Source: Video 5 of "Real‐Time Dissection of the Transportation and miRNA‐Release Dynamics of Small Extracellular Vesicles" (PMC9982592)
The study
The authors label small extracellular vesicles (under 200 nm) from human oral cancer cells (CAL27) with quantum dots, add them to cultured human umbilical vein endothelial cells (HUVECs), and follow single vesicles in the living recipient cells.

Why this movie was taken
It is one of the single-particle recordings used to measure a vesicle's position and speed over time. Red is the quantum dot signal (QD 705) bound to biotin on the vesicle membranes; each vesicle usually carries 2-4 dots. No other colour is visible in the frames seen, so the cell outline and nucleus are not marked. The yellow circle is not explained in the text; it appears to mark the vesicle being followed. For live tracking, cells were incubated with vesicles for 10 min at 37 °C, washed and imaged by spinning-disk confocal microscopy. No drug treatment is mentioned for this movie. Single panel; no clock or scale bar visible. The paper gives a 200 ms frame interval for its tracking, but not specifically for this file.

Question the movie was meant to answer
How does an individual vesicle move in an endothelial cell over time, in path and in speed?

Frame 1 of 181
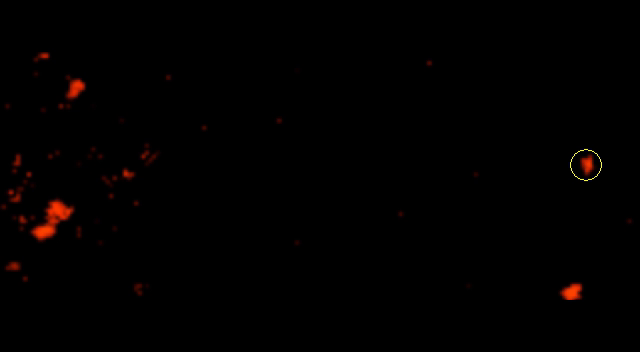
An endothelial cell from a human umbilical vein is handling small extracellular vesicles shed by oral cancer cells, cargo carriers under 200 nm across that can deliver miRNA. In other work, cells mostly take up such vesicles by endocytosis. The vesicle-containing endosomes are slowed and confined in the actin-rich cortex, then hauled along microtubules by dynein toward the cell centre or by kinesin outward, and many end in late endosomes and lysosomes. Each mode leaves its own signature in path and speed, which is what following one vesicle should reveal. The QD 705 signal reports vesicle membrane, not the miRNA inside.

After the brief loading and wash, the vesicles are unevenly distributed. The tracked one, circled, sits well apart from a crowded group on the far side of the field, with few other particles between, so its path should be easy to follow. Within that group, large bright patches lie among small faint spots. The patches are too big for single vesicles even allowing for optical blur, so they are probably several vesicles gathered in endosomes or clumped at the surface; the faintest spots may be single dots or noise. Cell edge and nucleus are not drawn here, but the authors' wider view of the same recording (Video 4) outlines them. The tracked vesicle lies just inside the cell margin, about one nuclear width from the nucleus, while the crowded group sits against the nuclear border, so travel toward the crowd is inward. Neither view shows whether the vesicle is internalised.

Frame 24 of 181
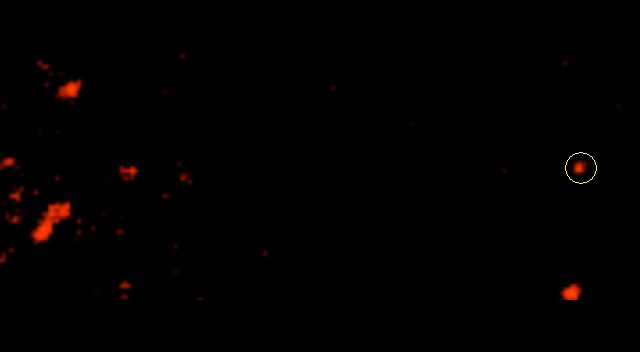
The tracked vesicle is so far barely travelling. It jitters back and forth over roughly its own width and ends only slightly displaced toward the crowded group, without the steady run expected of a carrier being pulled along a microtubule by dynein or kinesin. The bright patch nearest it holds its place, so stage drift is an unlikely source of this small displacement. The confinement fits a vesicle held at the membrane or an endosome caged in cortical actin, though a motor-bound endosome that has paused would look the same. If the paper's 200 ms interval applies, this covers under 5 seconds, too short to choose between them.

The vesicle's QD signal dims and recovers, probably because its few dots blink or it shifts in focus; this is not evidence of cargo release. In the crowded group, the large patches stay put while their outlines flicker, and the touching pair shows no clear merger. Most faint spots do not persist, which favours noise or blinking over moving vesicles.

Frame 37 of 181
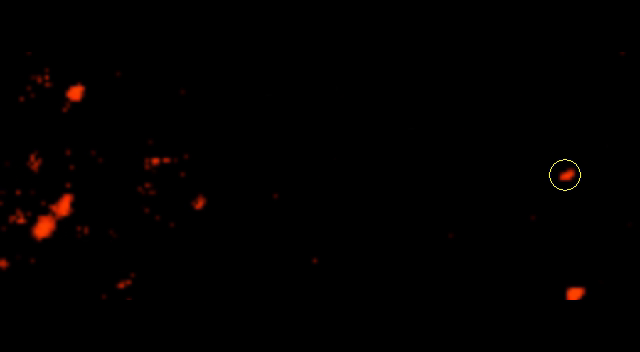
The tracked vesicle, or the endosome carrying it, has started to shift from jitter toward net travel. It holds its place at first, then creeps toward the crowded group and takes its largest step at the end, finishing only a little over one of its own widths away. The nearest bright patch shifts slightly the opposite way, so stage drift cannot explain this.

The one-way displacement weakens a fixed tether or tight cortical cage. The late, slightly larger step could be a motor engaging a microtubule after a pause, but moving actin or membrane, or a chance run of diffusion, could do the same over so few steps. Its last outline is stretched roughly along its path, perhaps motion blur, though it looked similarly elongated earlier while hardly moving.

The large patches remain near their places, and the touching pair again resolves into two lobes, so its brief blending was not a merger. A spot brightens at the group's edge, but its origin cannot be traced.

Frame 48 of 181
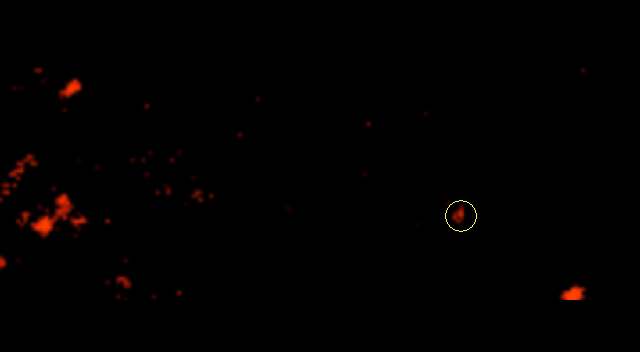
The tracked vesicle, probably inside an endosome, has switched to fast directed transport. It pauses briefly, then runs between eight and nine of its own widths toward the crowded group. Its first steps are the fastest; one short step interrupts the run, and it slackens near the end. Successive large steps without reversal make free diffusion or slow actin drift unlikely, while the fixed patches nearby argue against cell or stage movement.

A motor pulling the carrier along a microtubule now fits best. If the nucleus outlined in the wider view is a typical 15-20 µm long and fresh images were taken every 200 ms (about every sixth frame in the file repeats the one before), the run averages roughly 2-3 µm per second. Because the crowd borders the nucleus, the run is inward, which makes dynein the likeliest motor; in other cultured human cells it drives 85-98% of long inward movements of early endosomes [PMC3167862]. The path bends early in the run, perhaps following a curved track or switching tracks.

The QD signal fades late, probably through blinking or defocus. Its final elongation lies across the path, weakening my earlier motion-blur suggestion.

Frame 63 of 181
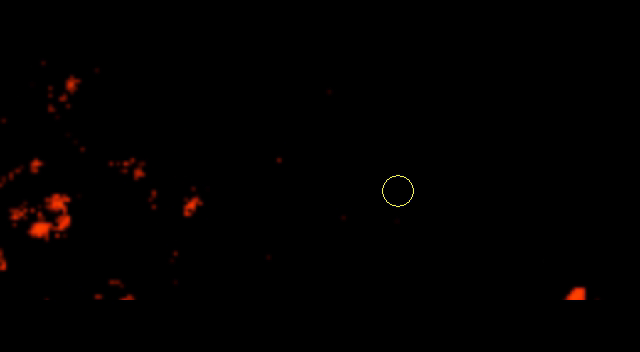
The tracked carrier is still moving toward the crowded group but has slowed, and it then drops out of detection. While its QD signal can be followed, it covers about two to three of its own widths, at a little over a third of its earlier pace along its net course, first sideways and then toward the group. Its motor may be meeting more drag or changing track, though the fading signal makes its position less certain.

The signal shrinks to a speck no brighter than background, then is lost from about frame 57. Because the large patches stay bright, the gradual loss suggests the vesicle is moving out of the focal plane; a few dots going dark together is also possible. Neither shows vesicle breakdown or miRNA release, and the black background means a weak remaining signal could lie below the display cut-off. The circle advances without a visible particle, so its later path cannot be taken as vesicle motion from these frames.

In the group, one spot at the near edge brightens in place and persists, probably by refocusing or blinking. Another brightens beside the pair and touches it, without clear fusion.

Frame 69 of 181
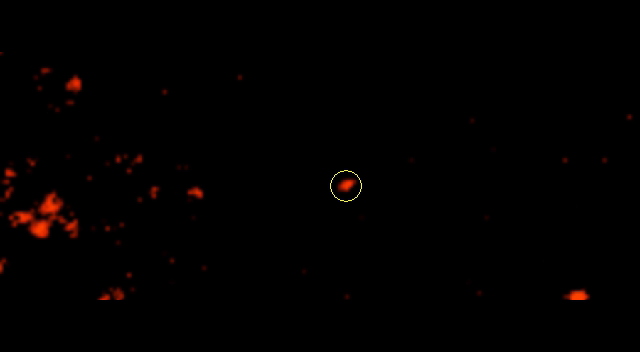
The tracked carrier probably survived its disappearance intact and has resumed fast motor transport. After it goes undetected, a faint speck appears about four of its own widths beyond the last sighting along the same course, brightens in the next frame and becomes a compact bright spot. That gap is what the carrier would have covered at its slowed pace. With no other candidate nearby, this is most likely the same carrier, though its identity is inferred. The recovered QD signal argues against vesicle breakdown or permanent label loss; it fits refocusing or dots blinking back on, and says nothing about the miRNA.

From the first speck, the carrier runs about three of its own widths toward the crowded group, nearly straight, in only two recorded steps (frame 68 repeats frame 67), somewhat faster than the average of its first fast run. A motor still or again engaged with a microtubule fits best, making the earlier slowing look temporary. The reappearance supports the circle's endpoint across the gap, not each step within it.

In the group, the spot touching the pair dims, fragments and partly returns, so that contact still shows no fusion.

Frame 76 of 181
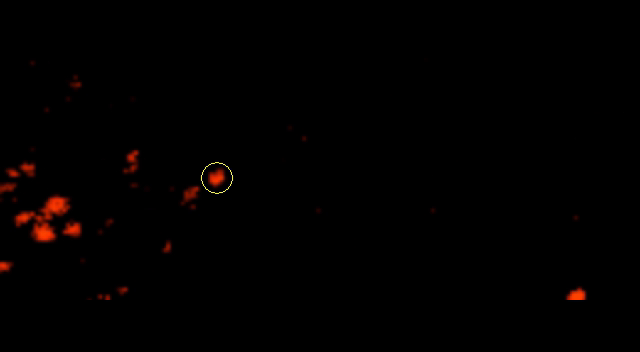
The motor transport has sped up, and the tracked carrier has now reached the near edge of the crowded group. It covers about ten of its own widths, picking up pace to a peak midway, then slowing as it approaches the nearest small spots. Its average is roughly 1.4 times that of the first run, but its peak only slightly exceeds the first run's fastest step. Taking the nucleus as 15-20 µm long and 200 ms between fresh images, it averages about 3-4 µm per second. That exceeds the average of about 1.2 µm per second for dynein-dynactin complexes in living human cells [PMC13016606], but early endosomes hauled inward by dynein are known to move in bursts of up to about 8 µm per second [PMC3167862]. Several motors may share the load, or drag may be low. The sustained inward run strengthens the case for a microtubule-bound carrier.

Its path curves gently, then turns aside near the nearest spot and passes beside it without contact, perhaps following a bent track or switching microtubules. The QD signal dips early but recovers, so the vesicle stays labelled throughout.

The large patches hold their places while their outlines flicker. The spot beside the pair has regained brightness yet stays separate, consistent with neighbouring compartments rather than fusion.

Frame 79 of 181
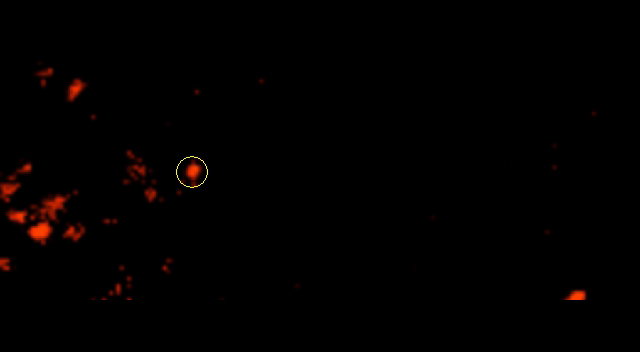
The fast run is ending: the tracked carrier brakes sharply and turns as it reaches the thinly populated edge of the crowded group. Its first step is a little over its own width, but the next two are only about half a width each, and the last swings back sideways with almost no progress toward the group. The motor may have met a microtubule crossing, an obstacle or an opposing motor, or partly let go of its track; three frames cannot separate these. A stall followed by jitter would point to detachment or capture, a renewed run to a track change.

The small spot it skirted fades in place and vanishes, just as the carrier's QD signal brightens. The two never touch, so blinking or refocusing explains this better than fusion.

Another small spot appears deeper in the group and persists near its place, as does one farther off that brightened. One large patch breaks up and dims, while its neighbour holds position, so cell movement does not explain the turn.

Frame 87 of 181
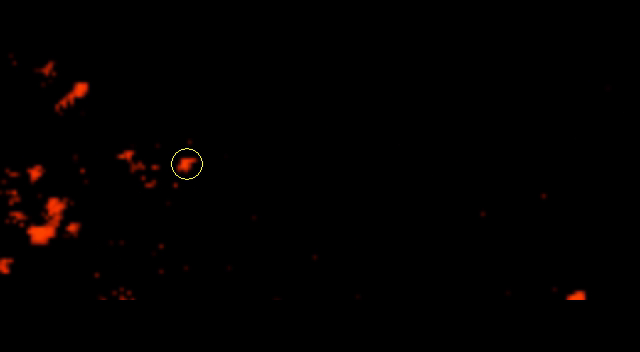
The tracked carrier's motor-driven run has given way to short back-and-forth motion at the edge of the crowded group. It first swings roughly one of its own widths sideways and away from the group, reverses by about two-thirds of a width in one frame, then makes only small steps. It ends less than a width from where it began.

This stall favours the motor letting go of its track, or capture by actin, another organelle or opposing motors, over an immediate switch to a new microtubule. The early backward swing could be a brief pull by an opposing motor, recoil or diffusion. A paused, still-attached carrier could look similar, so a renewed run remains possible. The QD signal changes outline but persists, and the carrier stays separate from the nearest patch, so docking or fusion is not shown.

The patch that broke up regains its brightness in place, so its earlier dimming was reversible, probably blinking or defocus. It is bridged to its neighbour at the end, but they also touched and separated before, so this is not yet a merger.

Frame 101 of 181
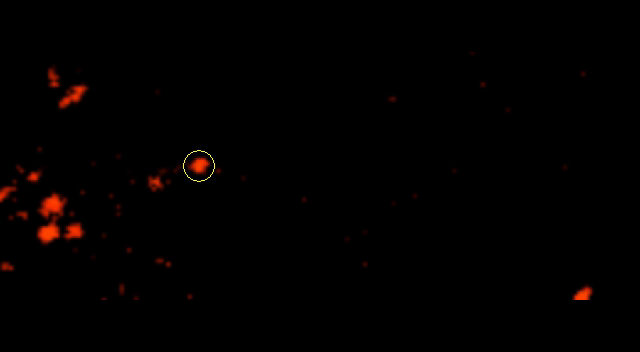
The tracked carrier remains stalled as far as long-range transport goes, but it now slips slowly back the way it came. It first edges toward the crowded group, then drifts away in small, mostly one-way steps, ending about one of its own widths farther out. That net drift is less than a tenth of its peak-run pace, so the motor-driven run has not resumed.

This drift weakens firm capture at a fixed site. A loosely held carrier could be diffusing, riding slow actin or organelle movement, or being pulled weakly by opposing motors. The isolated patch at the far edge shifts slightly the same way, so local cell movement may contribute, though the upper patch of the large pair barely moves.

The carrier moves away from its faint neighbour without contact, so docking is not supported. Its QD signal shrinks and recovers, consistent with blinking or defocus. The bridge between the large patches breaks, re-forms and breaks again, so it was not a lasting merger. The spot beside them nearly vanishes, then returns in place.

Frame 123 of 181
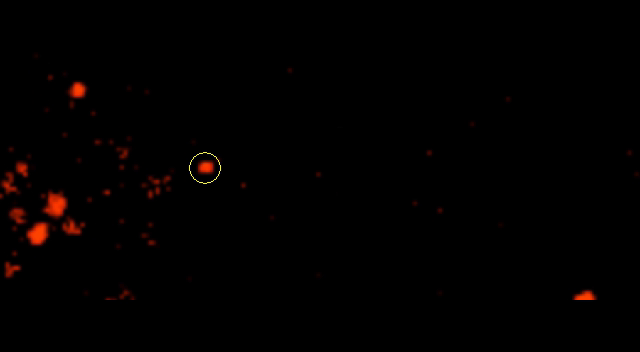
The tracked carrier is still stalled, and its slow backward slip has given way mostly to confined jitter. It wanders sideways over most of its own width, chiefly through one brief swing and return, then edges slightly away from the crowded group, for a net shift of about half a width. This is slower than the preceding drift, so steady pulling by a motor is unlikely. Since braking it has made no renewed run, for about 7 seconds if fresh images come every 200 ms. That favours a loose tether or a cage of actin and neighbouring organelles over a brief track change, although a paused, motor-attached carrier remains possible.

The carrier's QD signal dims and breaks up twice before returning compact, so label persists, and it does not contact its flickering neighbour. In the large pair, the lower patch shifts sideways, partly returns, then shifts again. This could be local motion or different dots blinking within a cluster. The spot beside it breaks up, reappears, briefly joins it and separates, again without lasting fusion.

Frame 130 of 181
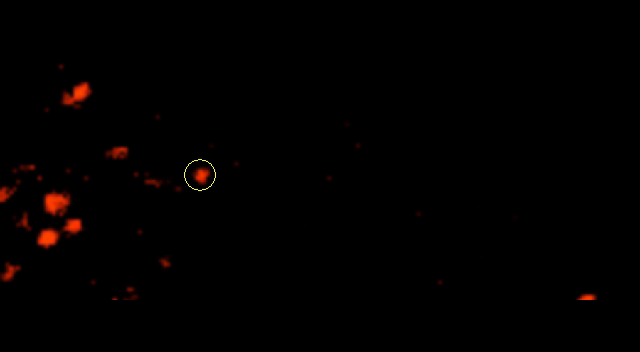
The tracked carrier is still caged or loosely tethered, but its last step hints that the hold is loosening. It jitters within about a third of its own width, then moves roughly half a width in one frame, mostly sideways and slightly toward the crowded group. That is well below its motor-driven steps, and similar isolated jumps have followed the stall. A chance diffusive step, a shift in the surrounding actin or a brief motor pull all remain possible; only further steps the same way would point to renewed transport. The carrier's QD signal changes outline but persists.

In the large pair, the lower patch shifts about half its width toward the side spot, while the upper patch and that spot barely move. Its steadier displacement favours local compartment motion over blinking within a cluster, though uneven blinking is not excluded. The side spot dims, then returns compact and bright in place, but remains separate. The pair's brief bridge also breaks, so neither contact supports fusion.

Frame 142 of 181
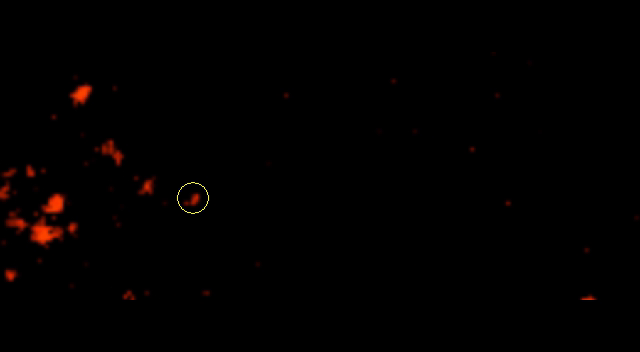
The tracked carrier is more mobile than during its stall, but it is shuttling rather than resuming sustained transport. It jumps sideways by about one and a half of its own widths, pauses, swings back by rather less, then heads sideways again, ending nearly two widths from its start and only slightly nearer the crowded group. The large patches do not follow these swings, so stage or whole-cell movement is unlikely.

This supports the loosening suggested earlier and weakens a tight cage. The brisker legs match the pace of the first run, so opposing motors on a side track are possible; diffusion within a larger space, or on a flexible tether, could also produce reversals over so few steps. The QD signal brightens at the turn, then dims and fragments almost to nothing before partly returning, probably through blinking or defocus, making the final sideways leg less certain.

In the large pair, the lower patch moves back away from the side spot and becomes ragged. That spot weakens but remains separate, so the earlier approach did not lead to visible fusion.

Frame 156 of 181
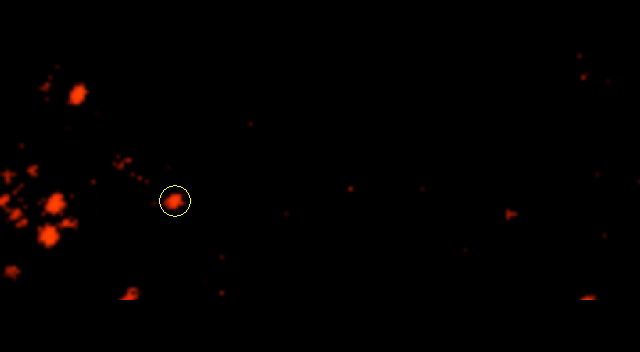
The tracked carrier makes a short burst toward the crowded group, then recoils partway and stalls again. The burst covers about three of its own widths in three frames, close to the pace of its first fast run. It then slips back by more than one width in a single step, a little farther in the next two, and barely moves from about frame 149. The large patches do not follow, so this is local movement. Brief motor engagement followed by release or opposing pull fits best, but a carrier released on a flexible tether could also lurch and recoil. Sustained transport has not resumed.

The burst brings it against a small neighbour, and the two signals blend at frames 144-145, leaving the turning point less exact. By frame 147 the neighbour lies apart again, and it is still a compact separate spot at frame 149 before it fades. That is the closest approach to docking so far, but separation with both signals present argues against fusion; the later fading is more likely blinking or defocus.

In the large pair, the lower patch becomes compact again and separate from its upper neighbour, so their renewed contact was temporary.

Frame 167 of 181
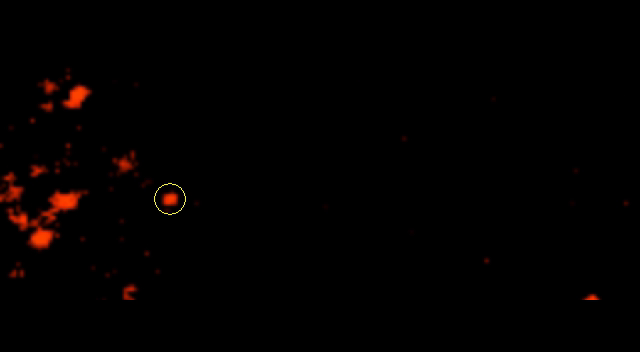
The tracked carrier is held again: its last small advance did not become a run. It moves about half its own width toward the crowded group in the first two frames, edges back slightly, then stays within roughly a fifth of a width. The isolated bright patches barely move. Renewed confinement so soon after the looser shuttling suggests a hold that alternately slackens and tightens, such as actin, neighbouring organelles or a weakly engaged motor, rather than permanent release from or capture by one structure. If fresh images come every 200 ms, it has gone about 15 seconds without sustained transport.

A faint signal flickers on the carrier's outer side, too intermittent to call a vesicle or a piece shed from it. The carrier's own QD signal shrinks and recovers, ending small but bright.

The large pair moves apart: the lower patch drifts away gradually, and the upper one stretches and shifts the other way at the end. That supports separate compartments. The side spot breaks up, and a broken strand lies between the patches, so its identity is no longer secure.

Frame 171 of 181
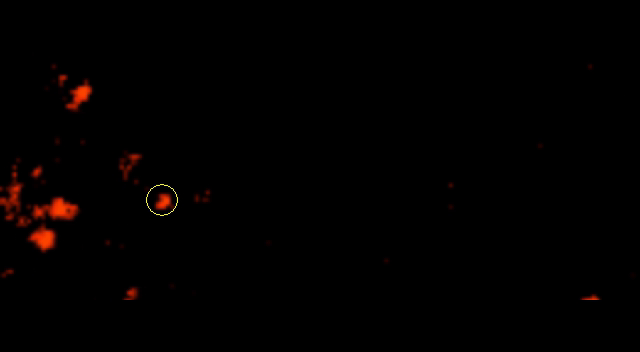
The tracked carrier is still held, though its hold has slackened slightly again. It first edges about a quarter of its own width away from the crowded group, returns, then slips toward it, ending roughly half a width closer. The isolated patches do not share this shift, so it is local. A step this small, following a reversal, fits a carrier loosening within its tether or actin cage better than a motor restarting a run, although a weak motor pull is possible. The carrier's QD signal becomes ragged but persists.

Faint specks recur on its outer side and do not follow its inward slip. This weakens the idea that they are attached to it, but they could still be noise or a dim separate vesicle.

In the large pair, the upper patch moves gradually back toward the nearly stationary lower one, so their recent separation is partly reversed. They remain distinguishable, with no clear fusion. The strand between them breaks into fragments, leaving a small spot beside the upper patch whose origin cannot be traced.

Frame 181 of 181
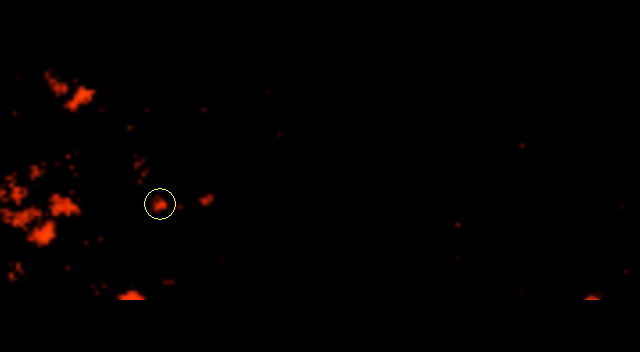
The tracked carrier lurches inward once more and is pulled or drifts back, so it ends the movie still held at the edge of the crowded group. It moves about one of its own widths toward the group within two frames, slower than its fast runs, stays near there until about frame 176, then slips back most of the way. The isolated patches do not share this trip. A flexible tether or loose actin cage fits best, though brief pulls by opposing motors could look the same. If fresh images come every 200 ms, it has gone about 17 seconds without sustained transport.

The specks on its outer side gather into a compact spot that recurs in roughly the same place, so a dim, separate vesicle now looks likelier than noise. The large pair remains two lobes.

Overall, jitter gave way to fast inward runs, then to intermittent confinement near the nucleus. The QD label dims and fragments in the last frames but is no weaker than at the start, so there is no sign of lasting label loss. Neither fusion nor miRNA release is shown.

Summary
Endothelial cells usually take up vesicles by endocytosis, then motors carry the resulting endosomes along microtubules. This movie fits that scheme, although uptake, motors and tracks are not visible. About every sixth frame repeats the one before, leaving 151 distinct images; at the paper's 200 ms interval the movie lasts about 30 s. The authors' wider view of the same recording (Video 4) outlines cell and nucleus, and shows that the carrier starts just inside the cell margin and that the crowded group borders the nucleus.

The QD-labelled carrier first jitters in place, then creeps inward (frames 1-37, about 6 s). It runs quickly (37-48), slows and disappears (by about 57), and reappears on the same course, probably the same carrier (66-69). A faster run, averaging about 1.4 times the first, ends in sharp braking at the group's edge (79, about 13 s). For the last 17 s it stays near there, alternating between confinement, slow backward slip and short lurches that partly recoil, with a small net inward gain. Inward motor transport, probably by dynein, followed by loose tethering or an actin cage fits best. The crowded patches mostly hold position. Neither fusion nor miRNA release is shown.

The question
For this one carrier, the movie answers it well in path and partly in speed. Motion is what the authors call "slow-fast-slow": slow confined movement near the cell edge (1-37), directed and gently curved inward travel, itself interrupted by a slow, partly unseen stretch (37-79), then confinement near the nucleus with bursts and reversals (79-181). Nearly nine-tenths of the inward displacement occurs in the middle phase. Rough speeds were 2-3 µm per second in the first run and 3-4 in the second, but these assume a nucleus 15-20 µm long and the 200 ms interval. Early endosomes in other human cells make dynein-driven bursts of up to about 8 µm per second [PMC3167862]. The path is inferred, not seen, at about frames 57-65, where the circle is empty. The turning point near frame 145 is less exact because the carrier blends briefly with a neighbour. One track cannot establish typical behaviour, and dynein is inferred from direction only.

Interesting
1. The carrier lurches inward and slips back (142-156, 171-181) while isolated patches do not follow. This could be an elastic tether, a loose actin cage or opposing motors; purified vesicles carrying dynein and kinesin-3 show runs, pauses and reversals without other regulators [PMC10662051]. The recoil is clear; its cause is uncertain. Imaging with labelled actin and microtubules, plus latrunculin or dynein inhibition, could separate these.

2. The run after the dim interval is faster on average than the first (69-76 versus 40-48), though the fastest steps differ little. More engaged motors, lower drag or a different track could explain it. I am moderately confident of the difference, given the inferred identity and few steps. Fast volumetric imaging with labelled microtubules and a known interval would test it, and would show whether the carrier had changed depth.

3. The large paired patches beside the nucleus repeatedly touch and separate (for example 87-101, 167-171) without lasting merger. They may be neighbouring endosomes making transient contacts, or clusters with blinking dots. I am fairly sure they stay distinguishable, unsure what they are. Rab5, Rab7 and LAMP1 markers, with two vesicle populations in different dyes, would show their identity and any content mixing.

